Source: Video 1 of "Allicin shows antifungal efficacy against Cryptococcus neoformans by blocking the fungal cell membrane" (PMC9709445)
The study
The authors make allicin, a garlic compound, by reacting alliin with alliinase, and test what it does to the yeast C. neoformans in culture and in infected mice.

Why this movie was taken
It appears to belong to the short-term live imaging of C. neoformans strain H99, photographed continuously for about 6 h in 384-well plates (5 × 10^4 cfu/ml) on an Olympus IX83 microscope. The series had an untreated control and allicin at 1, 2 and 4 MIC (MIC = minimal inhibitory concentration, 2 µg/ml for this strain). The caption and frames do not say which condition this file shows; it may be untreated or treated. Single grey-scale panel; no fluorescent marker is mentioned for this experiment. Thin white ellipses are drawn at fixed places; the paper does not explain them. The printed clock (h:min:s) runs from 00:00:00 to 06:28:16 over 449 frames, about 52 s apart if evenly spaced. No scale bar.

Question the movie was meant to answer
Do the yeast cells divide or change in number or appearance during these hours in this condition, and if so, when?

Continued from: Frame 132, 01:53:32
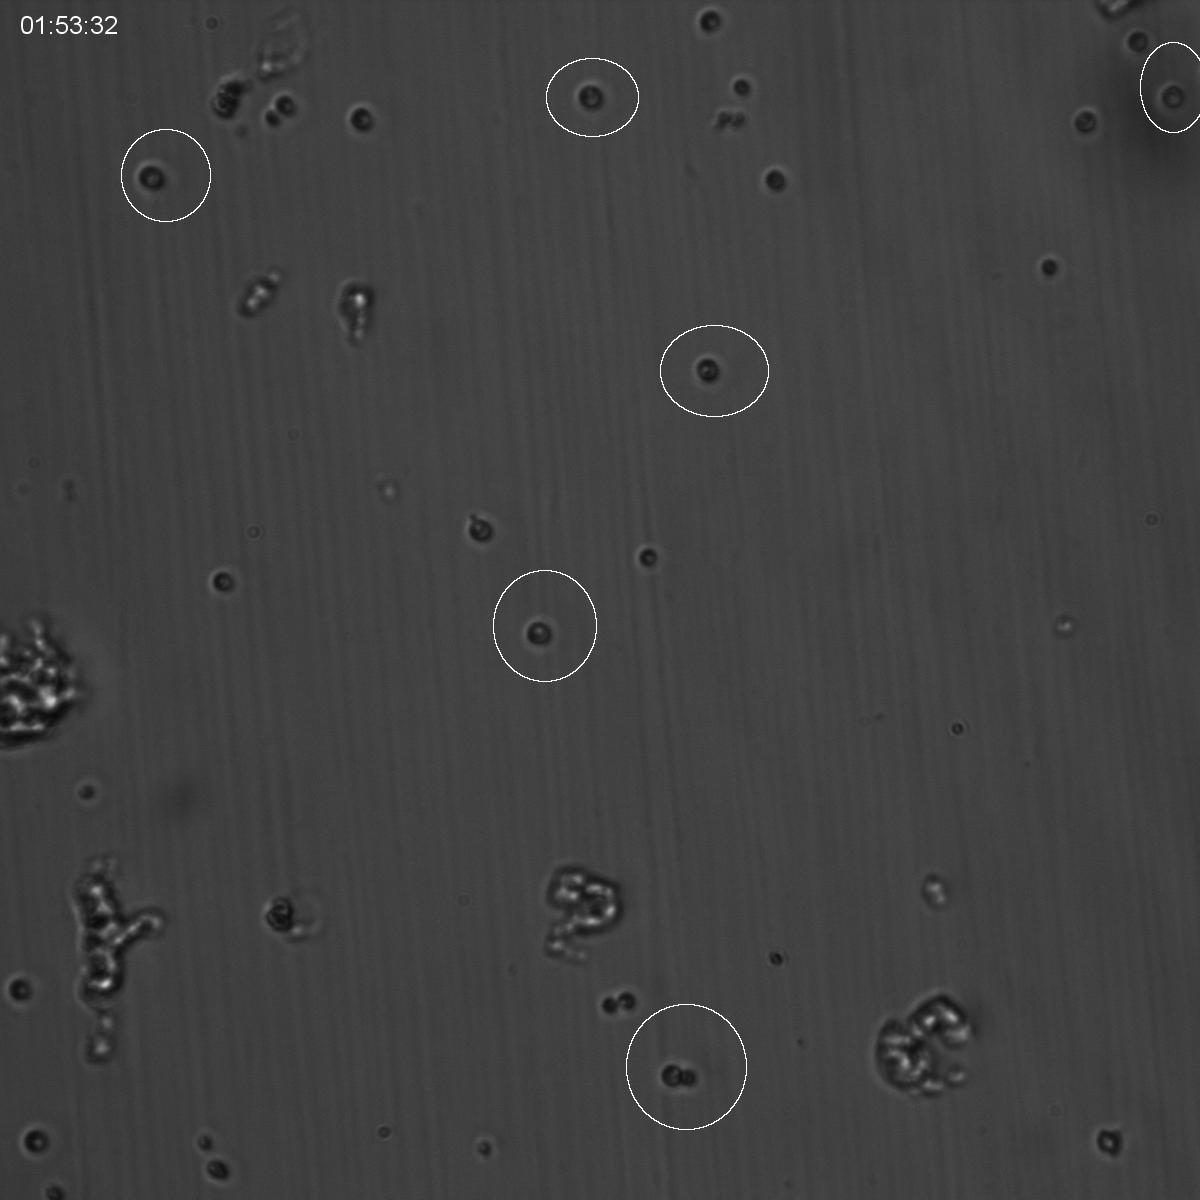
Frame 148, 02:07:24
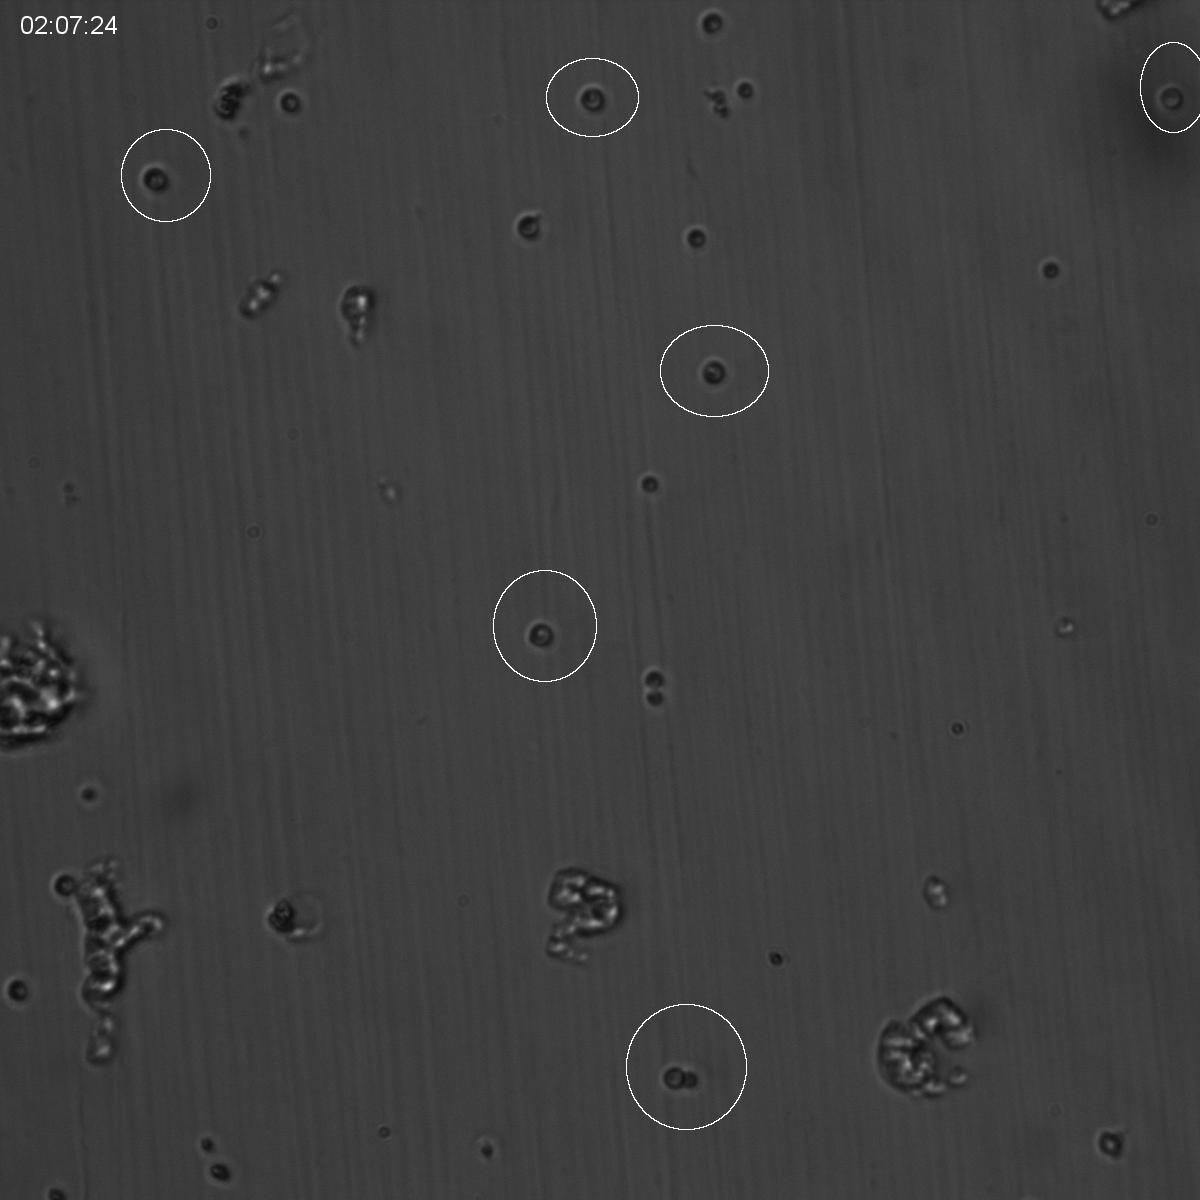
The current keeps sweeping loose yeasts past the anchored ones, and the budded drifter now looks more convincingly like a mother cell. Its projection swung from upper left through the top to upper right as the cell crossed about a quarter of the field, staying joined throughout. That supports rolling and weakens the loosely stuck particle idea, though a firmly bound one is still possible. The bud shows no clear growth.

Contact still rarely ends in adhesion. One single cell skirted the middle-right ringed cell, another brushed a two-part body, and the pair rounded the central lobed mass still joined; all moved on. A new single cell appeared above that mass, moved quickly, then slowed, probably sinking into slower fluid near the floor.

Fewer loose cells remain because several left the field, so the drop is not death. The cell right of the middle-right ellipse has held for nearly 20 minutes, so it is probably attached. Ringed single cells remain unbudded and the lowest pair unchanged, but without a known condition this does not show arrest.

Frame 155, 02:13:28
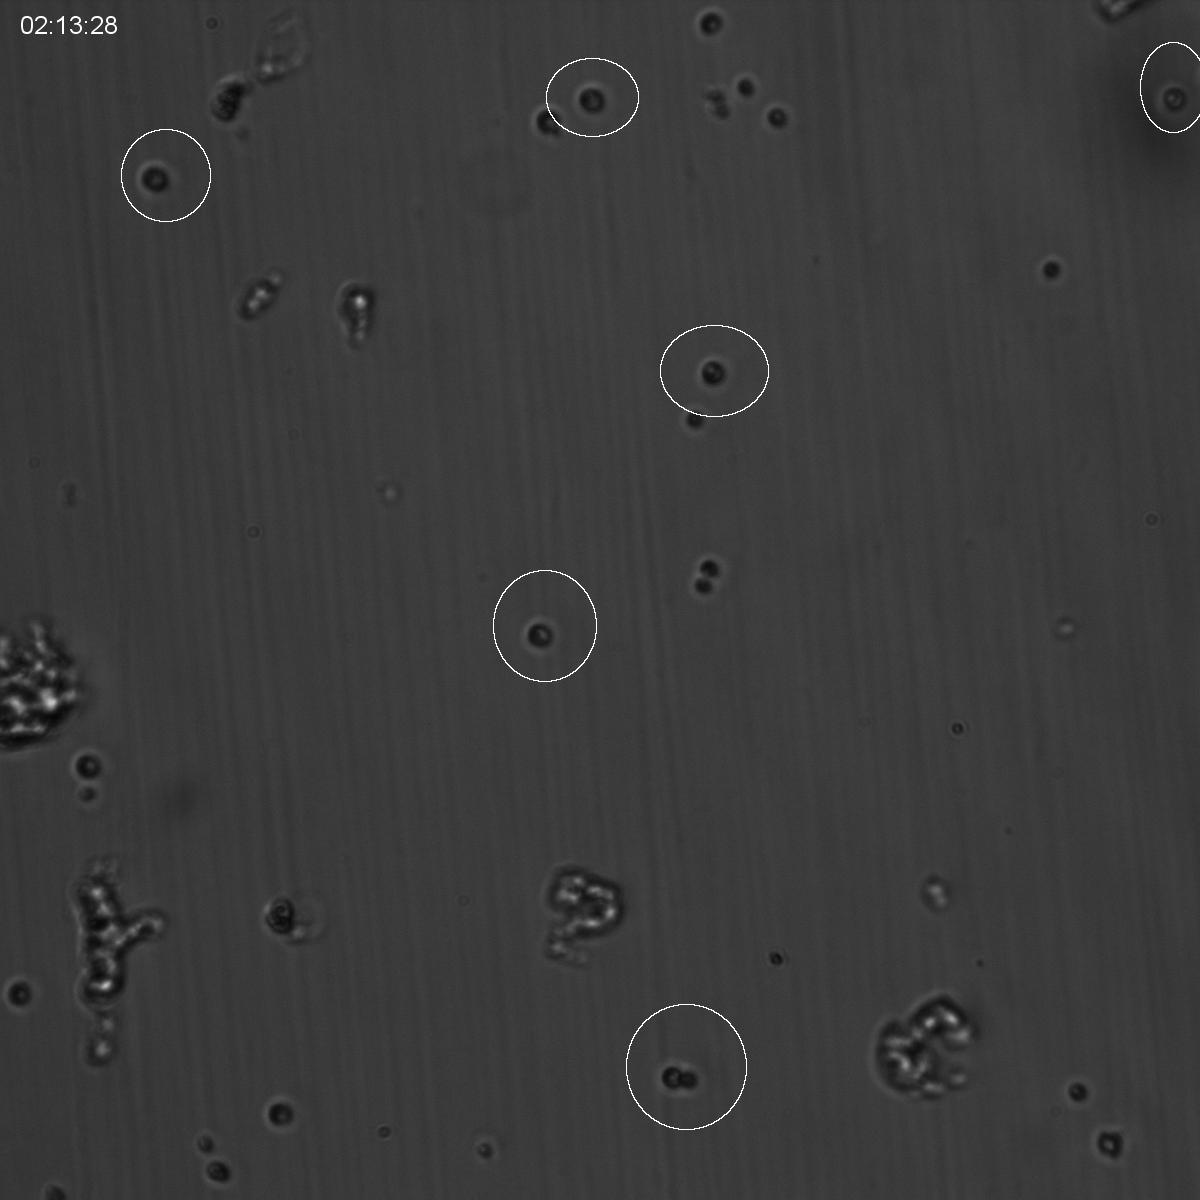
The shared current is still carrying loose yeasts past the anchored ones, and the budded drifter keeps rolling as it goes. Its projection turned from upper right to lower right by about 2:10 while the cell approached the top ringed cell. It has now travelled more than half a turn with its mother, so a bud or firmly bonded cell is more likely than loose debris, but it has not visibly enlarged.

The drifting pair tilted nearly sideways and then became steeper again without separating. A single cell slid off the branched mass and now lies beside a smaller stationary body; this resembles budding but is only a passing encounter. Two loose cells entered near the lower edge while one left at the top, so the count still follows transport.

The cell right of the middle-right ellipse has held for about 25 minutes, and two near the top edge also stayed put, suggesting firm adhesion beyond the ringed cells. The ringed single cells remain unbudded and the lowest pair unchanged; six minutes cannot distinguish slow growth from arrest.

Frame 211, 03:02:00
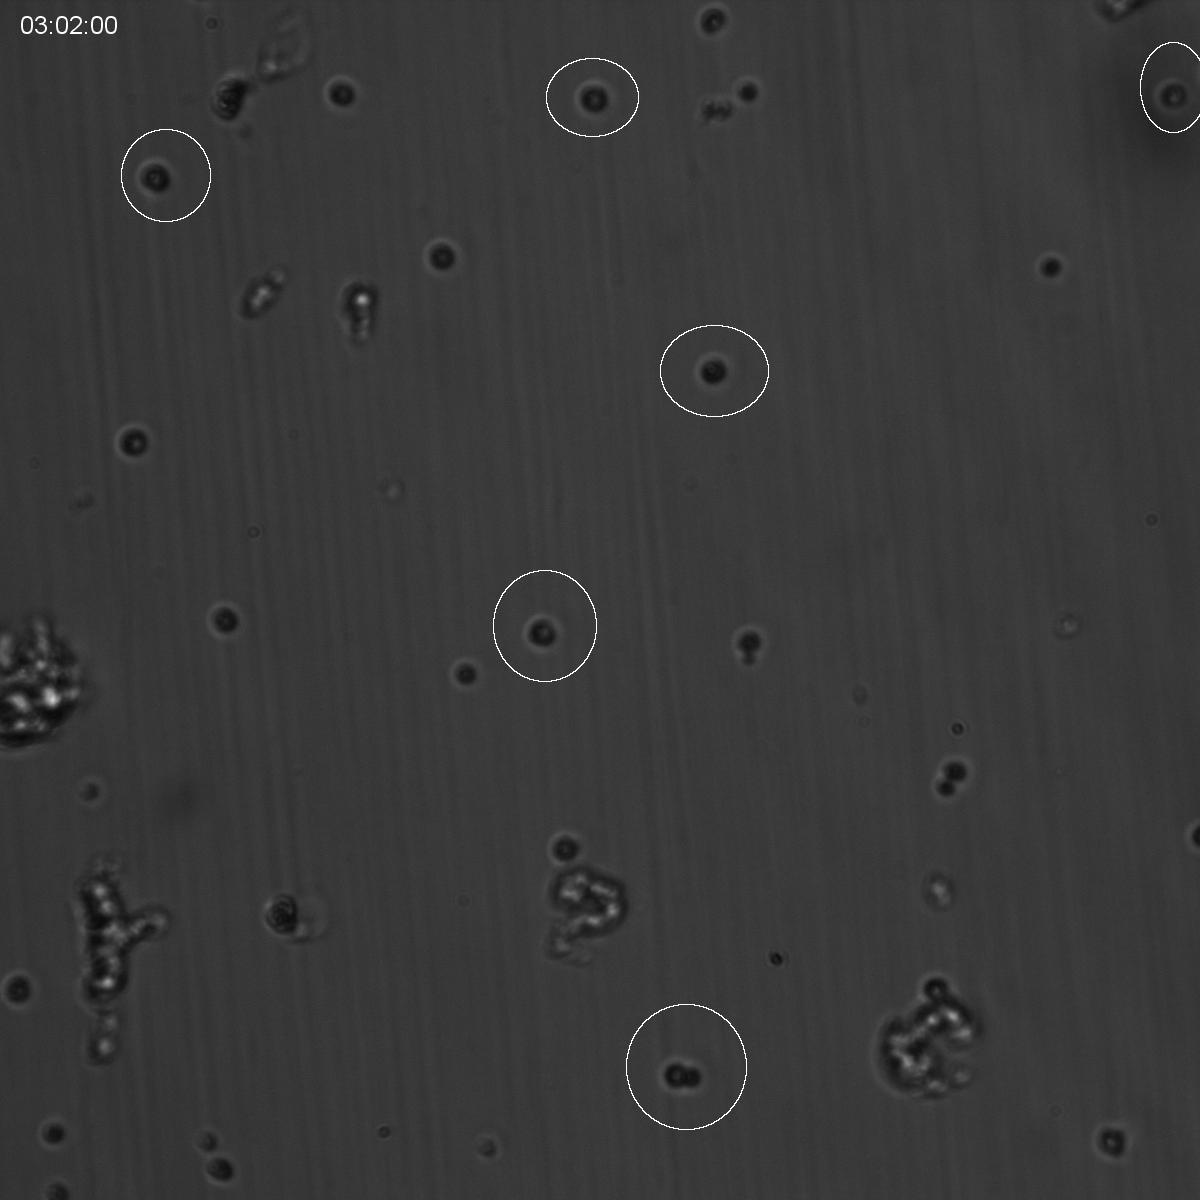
The anchored yeasts have now held still long enough for their lack of budding to carry some weight. The central ringed cell has sat unbudded for over two and a half hours, the upper-left and middle-right ones for about two, the far upper-right one for over two, and the top one for about 105 minutes. A growing Cryptococcus cell would usually show a bud in that time. The lowest pair also stays joined without clear enlargement. Growth therefore looks slow or paused, but a lag after inoculation, cool or poor medium, a bud hidden beneath the cell, or allicin could each explain it. The slightly darker cell bodies fit a focus change better than swelling, because the lobed masses soften too.

The current still sets the local count. The budded drifter slipped past the top ringed cell and left at about 2:27. Its projection had been in view for nearly an hour without visibly enlarging, which also fits slow or paused growth if it was a bud. A single cell lifted away from the stationary body at lower left, confirming a passing encounter. A joined pair and another cell with a bud-like projection drifted in from below; neither visibly arose by division here.

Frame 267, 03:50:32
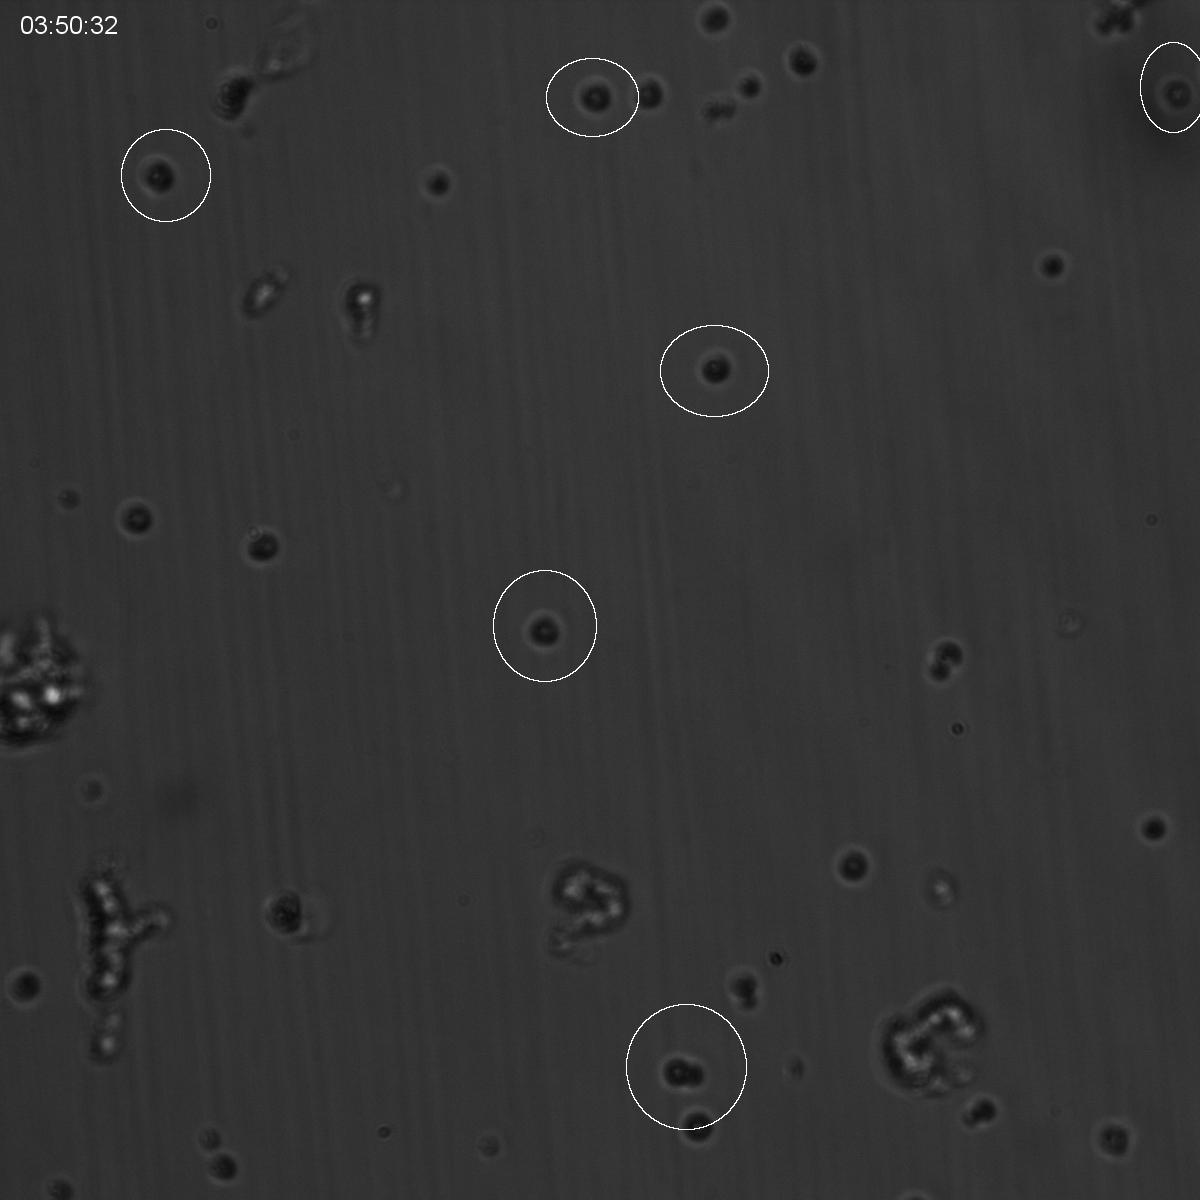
The anchored yeasts have now gone well beyond one expected cell cycle without visible budding, which strengthens the case for slow or paused growth. The central ringed cell has stayed single for almost three and a half hours, and the upper-left, middle-right and top ones for about two and a half, against a reported 75 minutes between bud emergences in rich medium (PMC5137879). The lowest pair has neither separated nor clearly enlarged. The cells look softer and darker, probably from focus drift, so a small bud could be missed. Allicin, long lag and poor growth conditions remain indistinguishable.

Passing cells can mimic division. A single cell drifted up from the central lobed mass, touched the middle-right ringed cell at about 3:26 and moved past it by 3:34. The body now beside the top ringed cell came into focus in open field below it at about 3:40, probably by sinking, then drifted up and slid around the anchored cell's edge. The one at the lowest ellipse's edge is also a recent arrival. The joined pair to the right of centre is a newcomer; the earlier pair travelled toward the upper right, still joined. None of these additions was a birth.

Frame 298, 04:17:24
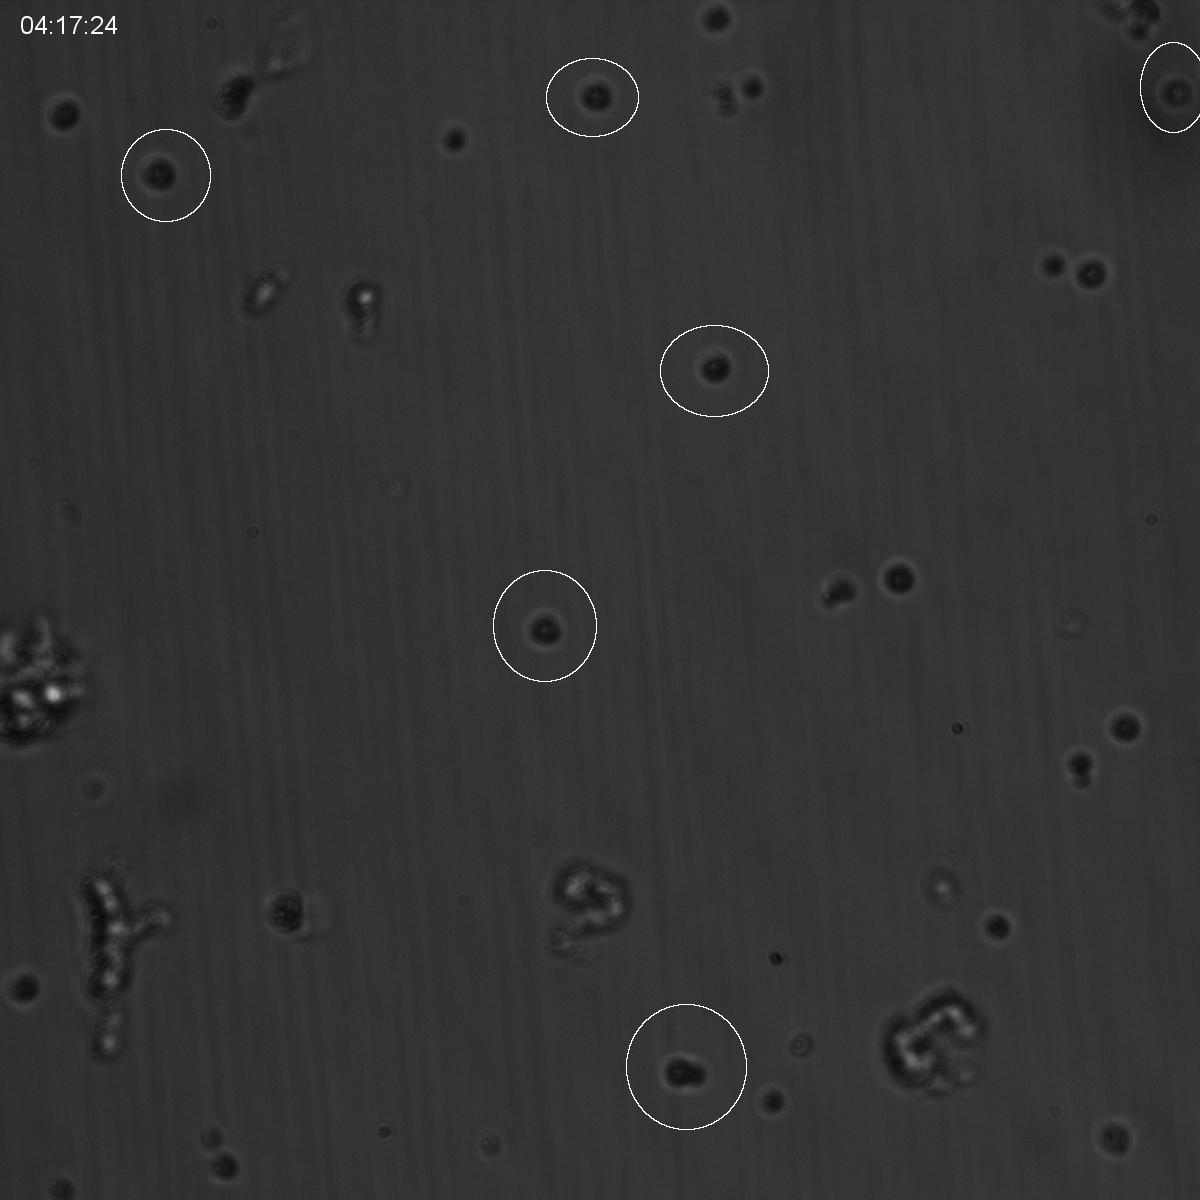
The anchored yeasts still show no visible bud. The central ringed cell has now been single for almost four hours, the upper-left and middle-right ones for over three, and the top one for about three. The lowest pair stays joined; its notch looks shallower, but focus could explain that. This is longer than two typical cycles in rich medium, so slow or paused growth is more likely, with cause still unknown.

The current continues to create false divisions. A single cell rose from lower right of centre and now lies beside the long-stationary cell right of the middle-right ellipse, resembling mother and daughter. Two other drifting singles caught up with two-part bodies, overtook them and are now moving just ahead. Height above the floor and drag probably set these speeds. The two-part bodies turned without separating, and one slipped past the lower-right mass.

A new cell has also attached. A small single that came into focus just before 3:50 between the two upper-left ellipses slid a few diameters toward the upper right, stopped by 3:54 and has stayed put since. The visitors beside the top and lowest ringed cells moved on.

